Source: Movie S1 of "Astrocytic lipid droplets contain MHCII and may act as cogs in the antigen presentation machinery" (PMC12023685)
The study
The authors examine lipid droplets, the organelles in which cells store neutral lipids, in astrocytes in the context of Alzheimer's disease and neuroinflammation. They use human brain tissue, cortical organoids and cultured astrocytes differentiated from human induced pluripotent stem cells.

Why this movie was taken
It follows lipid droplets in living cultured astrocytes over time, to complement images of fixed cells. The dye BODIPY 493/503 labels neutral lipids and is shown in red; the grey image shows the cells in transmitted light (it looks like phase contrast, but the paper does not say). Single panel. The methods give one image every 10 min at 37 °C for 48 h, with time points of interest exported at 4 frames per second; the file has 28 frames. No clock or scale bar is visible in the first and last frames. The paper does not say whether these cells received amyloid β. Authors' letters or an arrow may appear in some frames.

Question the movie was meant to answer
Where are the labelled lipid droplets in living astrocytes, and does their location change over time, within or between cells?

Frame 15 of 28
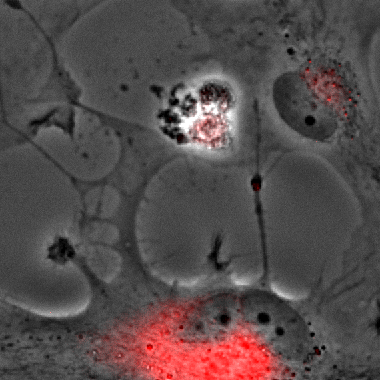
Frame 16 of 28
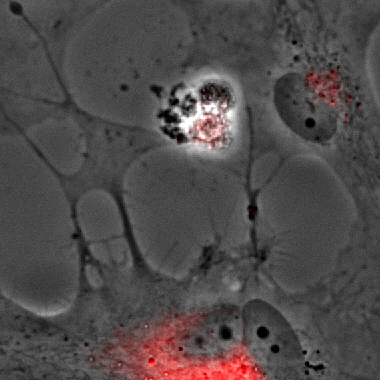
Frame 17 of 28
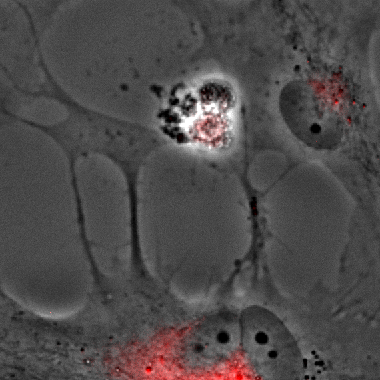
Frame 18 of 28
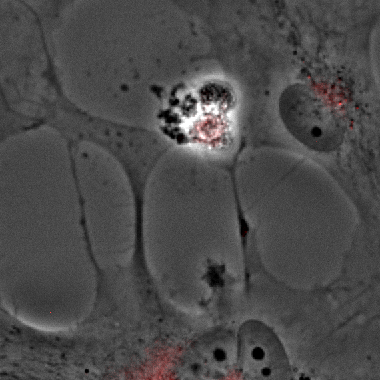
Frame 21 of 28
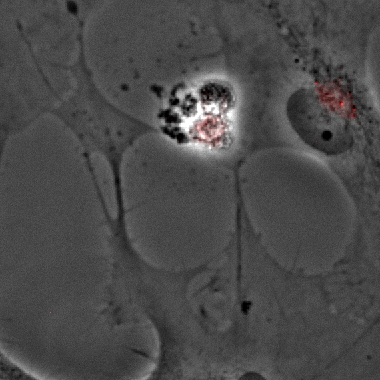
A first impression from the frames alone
Cargo loses BODIPY as it changes shape and leaves the strand's line, while the dark body persists. Seen: the ruffled R-side front is beyond the cargo in frame 19, and the compact labelled cargo with a strong halo remains on the strand in frame 20. In frame 21 it is irregular, beside the strand's end and without visible label, and in frame 22 it is still dark and compact and further from S. S and the central rounded body keep label in frames 20-22. The authors' letters and arrowhead end at frame 13, well before this. Inference: the coincidence of label loss, reshaping and leaving the strand may mark a real handover, such as release or entry into another compartment. Label loss alone could be focus or bleaching of an already weak signal. Lipid breakdown in one frame interval would be fast for the whole signal to vanish.

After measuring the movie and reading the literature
Lipid label fades below display limit, not lost
In the one event filmed, a dark package moving along a thread between two astrocytes seems to lose its fat dye as it changes shape, but one picture in the paper shows a faint spot of dye at that later position, so the dye probably dimmed below the movie's display cut-off.

This rests on one cargo in one movie. Raw fluorescence, focal stacks and a membrane marker are not available, so why the cargo dims, and whether it is inside the recipient, cannot be tested.

A dark, lipid-labelled swelling travels down a thin strand from the sender astrocyte (S) towards the recipient (R). The first reader noticed that between frames 20 and 21 it lost its red label, changed shape and left the strand's line, and asked whether this marked a handover.

Most of the picture is right. The swelling is compact with a bright halo in frames 19 and 20, and irregular, beside the strand and without a halo in 21 and 22. Halo brightness falls from 104 to 82 and displayed red from 783 to 20, then 0. Neighbours do not share the step: the stationary rounded body keeps 99% of its red, S does not dim, sharpness is unchanged and the layers stay aligned. The change is local.

But the overlay has a hard floor. Most pixels are exactly zero, and R's right nuclear rim, visible in the paper's fluorescence panel, is zero in the movie. It cannot show that label is absent. The cargo had already dropped about threefold in displayed signal since frame 15, and a five-pixel trace persists in frame 21, where the background has only one hot pixel.

Fig. 3b gives a better test. Its 9h00 fluorescence panel contains a faint arrowed spot. Scaled from the rounded body and the 8h40 panel, it falls 8 px from the frame-22 dark body, 31 from frame 21 and 49 from frame 20. The same mapping places the two other panels within about 6 px of their expected frames, and R's nucleus also lies lower than in frames 20 and 21. The transmitted-light panel under that time matches frame 20. The two 9h00 panels thus appear to be two frames apart, and one shows dye where the overlay shows none.

Against this: it is one small, compressed panel read by eye, displayed red does reach zero, and the spot looks dimmer than at 8h40. Some real, local dimming probably happened. Flattening or a change in height within the thin recipient sheet is inferred. Partial release remains possible, since the floor would hide diffuse dye.

Droplet passage along the strand is the paper's claim, and droplets in such tubes were reported in endothelial cells. What remains is a caution: this disappearance should not be read as lipid breakdown, and the 9h00 panels deserve checking.

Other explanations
1. Local change of height of the cargo (out of the fluorescence plane), about 35% as a contributor: fits halo and label changing together; the dark core stays compact and the rest of the field stays sharp. No z-stack, so open. Compatible with the main explanation.
2. Real partial release or spreading of lipid at handover, about 15%: the step coincides with reshaping, halo loss and leaving the strand. Against: no new red spots nearby, label apparently still on the body in frame 22. The display floor would hide diffuse spread, so it is not excluded.
3. Complete breakdown or total dye loss within one 10-min interval, about 5%: contradicted by the figure spot and the frame-21 trace, but the refutation rests on one faint panel.
4. Field-wide bleaching, focus or stage error as cause of the 20-to-21 step, under 5%: rounded body and S unchanged. Slow bleaching does bring the cargo closer to the floor. A large red-layer shift occurs in frame 27 only among frames 19-28.
5. Identity swap with an unlabelled R granule, about 8%: no other cargo remains on the strand, displacement from 20 to 21 is about 17 px, and the figure spot follows the dark body. The 10-min sampling cannot exclude it.

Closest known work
Nearest: PMC12023685 (source, opened): the same event, reported as LD transfer through a TNT. What is left as new is only a caution: the overlay hides weak label, and the two 9h00 panels appear to be two frames apart.
PMC4476149 (opened, passages): lipid droplets as TNT cargo in endothelial cells, stained with BODIPY 493/503 and other dyes; its double-labelling did not prove direct transfer. Same cargo kind; no fate after arrival in the passages read.
PMC5719970 (opened, passages): human astrocytes on the same type of recorder pass alpha-synuclein aggregates by TNT-like protrusions. Different cargo.
PMC9023195 (opened, passages): migrasomes on retraction fibres can be taken up or rupture; an alternative handover model, not tested here.

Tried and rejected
Rejected for the 20-to-21 step: field-wide bleaching, field focus change, red-layer misregistration and duplicated frames. Found but not relevant to the step: displaced red layer in frame 27, jump in display or exposure between frames 4 and 5. Uninformative: a maximum-red test in S's nuclear region, because the box included labelled cytoplasm; R's right nucleus was used instead. An automatic search for R's nuclear edge failed in frames 18 and 22 (it found a nucleolus in 18 and the cargo in 22), so only its frame 19-21 values are used. Figure pixels were not available to scripts, so positions and brightness in the figure were read by eye. Searches for label loss on arrival found no direct match.

